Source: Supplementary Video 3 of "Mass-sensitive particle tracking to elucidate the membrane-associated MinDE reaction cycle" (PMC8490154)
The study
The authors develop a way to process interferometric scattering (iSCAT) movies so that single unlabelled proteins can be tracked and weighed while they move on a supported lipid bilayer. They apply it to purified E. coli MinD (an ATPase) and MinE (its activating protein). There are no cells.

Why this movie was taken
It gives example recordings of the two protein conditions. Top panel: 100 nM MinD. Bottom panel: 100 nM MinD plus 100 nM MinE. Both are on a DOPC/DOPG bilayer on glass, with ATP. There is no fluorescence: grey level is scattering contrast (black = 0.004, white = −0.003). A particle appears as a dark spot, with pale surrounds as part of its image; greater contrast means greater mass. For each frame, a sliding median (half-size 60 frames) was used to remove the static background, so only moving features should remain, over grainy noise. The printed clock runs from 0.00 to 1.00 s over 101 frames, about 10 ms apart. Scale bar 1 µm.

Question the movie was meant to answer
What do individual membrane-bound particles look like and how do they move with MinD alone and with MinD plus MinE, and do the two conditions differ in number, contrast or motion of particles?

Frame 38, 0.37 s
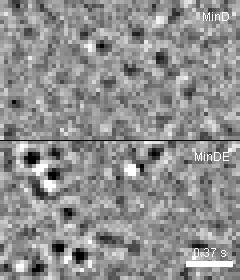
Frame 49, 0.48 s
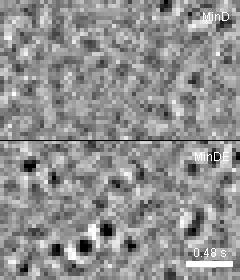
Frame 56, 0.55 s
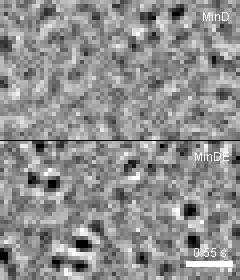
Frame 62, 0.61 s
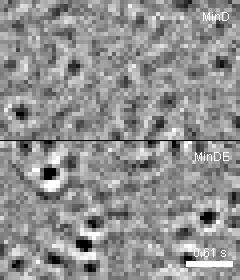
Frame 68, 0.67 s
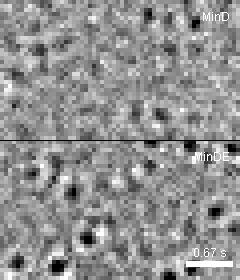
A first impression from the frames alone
A strong complex is nearly immobile for about 140 ms, too long for free diffusion at the average rate. Seen: in every sheet frame from 0.48 to 0.62 s the middle row member lies within about one pixel (roughly 0.1 µm) of the same position, while neighbours appear and vanish. Calculation: at the notes' 0.2 µm²/s the expected spread over 140 ms is about 0.33 µm, and remaining inside a 0.1 µm radius throughout has a very small probability. Inference: a linear ensemble mean-square displacement can hide arrested or much slower complexes, so 'free diffusion without trapping' may be wrong for this one. It may be a larger assembly, one pinned to a defect, or one bridged to neighbours. Replacement of one complex by another at the same place would itself imply a site.

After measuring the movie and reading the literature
Some Min complexes seem to stop and go
In one second of film, 5 of 22 longer tracks of MinD/MinE complexes held still for about a tenth of a second, 3 of them between moves, but a control protein did so too and the cause is untested.

On this supported membrane, MinD/MinE complexes should wander freely. The first reader noticed one that did not. Tracking finds a real rest, shorter and less isolated than described, and leaves its cause open.

The middle member of the lower-left row rests at one point in frames 50-52. In frames 53-54 a spot lies about 140 nm away. In frames 55-64 it is back at the same point, with a radius of gyration of 15 nm. The continuous rest is thus about 100 ms. The linked track moves before and after, with overall diffusion near 0.1 um2/s. Brownian motion at that rate gives such a rest in about 5 of 100,000 simulated tracks, and at 0.2 um2/s in none of 20,000.

The stop is not unique. Of 22 MinDE tracks of at least ten frames, 5 contain one, and 3 show motion on both sides. One of 5 tracks of the aldolase standard, which has no Min protein, also stops; protein A gives 0 of 13. The MinDE share is not significantly higher than the controls (P 0.13 to 1.0), and MinD alone gives one usable track, so nothing here shows a MinE effect.

Two artefact tests matter. Fast spots put through median subtraction, clipping and the same tracker never become this still, while simulated sticking is recovered. But a mixture of fast and permanently slow particles does make stops, and linking errors make 2 of 20 to 6 of 25 of them look flanked by motion. The real 3 of 5 is higher, few competing spots lie near the moving steps, and contrast is similar inside and outside the stop. This favours one particle stopping and going, at about 65%, without proving it.

Stronger MinDE tracks step less, which fits a MinE or size effect, but clipping and motion blur confound this and mass cannot be read. Sticking to the bilayer is the simplest cause; it is inferred only, and no second visit to the same point was seen outside frames 50-64.

The paper plots a slow tail and slower MinDE, fits about 10% of trajectories with two components but reports one average, and warns that slow particles lose contrast. Its dwell-time plots concern mass and residence. I found no description of stops. The companion paper discards 'too stationary' tracks with fast and slow components, so this is a new case of a known kind. Times follow the printed clock; recordings were made at 200 Hz, and whether displayed frames are 5 or 10 ms apart is undecided.

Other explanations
1. Fast and permanently slow particles, D about 0.01-0.02, joined by linking errors (about 30%). For: reproduces stops and some flanked ones; identity uncertain at frames 53-54. Against: few competing detections at the steps; 2/20 to 6/25 flanked against 3/5.
2. MinE bridging or large multivalent complexes that grip the membrane (about 25%). For: stronger MinDE tracks step less (rho -0.50, P 0.0002; not protein A or aldolase); paper reports slower, longer-dwelling MinDE. Against: aldolase stops; no significant excess; within-track contrast does not rise consistently (tracks 110 and 188 are no brighter when still); clipping and motion blur confound.
3. Median, clipping or ring pinning of a fast particle (about 4%). For: bright flanks; site trace negative when neighbours are about 3 px away. Against: simulations, although their PSF was approximate.
4. Free diffusion at 0.2 um2/s for this interval (below 1%): checks ('all 0.2': 0 stops in 261 tracks).

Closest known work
Nearest opened: PMC8490153 (keyword passages), dynamic mass photometry on supported bilayers: excludes 'too stationary' tracks with a fast and a slow component (2 of 343 in one dataset). Same: mixed fast/slow label-free tracks. Differs: other protein, used as a filter.
PMC8490154 (opened, source): slow tail, two-component fits.
PMC4671060 (keyword passages): C2 domains on supported bilayers, immobile particles excluded; fluorescent, immobile throughout.
PMC12597221, PMC11957375: search abstracts only.
Left as new: only a within-track description of roughly 0.1 s stops for MinDE in this movie, unproven as to identity and cause.

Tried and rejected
Rejected: free diffusion at 0.2 um2/s for this interval; one Brownian D matched to the whole track; lognormal constant D (median 0.2-0.4); whole-stage drift (other spots move); a reused hot spot (only frames 50-64 hit the point).
Not rejected: fast-plus-slow mixture with linking errors.
Undecided: frame interval. Gate-truncated D for the standards is 0.8-1.1 at 10 ms and 1.6-2.3 at 5 ms, against about 1-1.5 in Supp. Fig. 4. Jitter of two resting neighbours: too few frames.

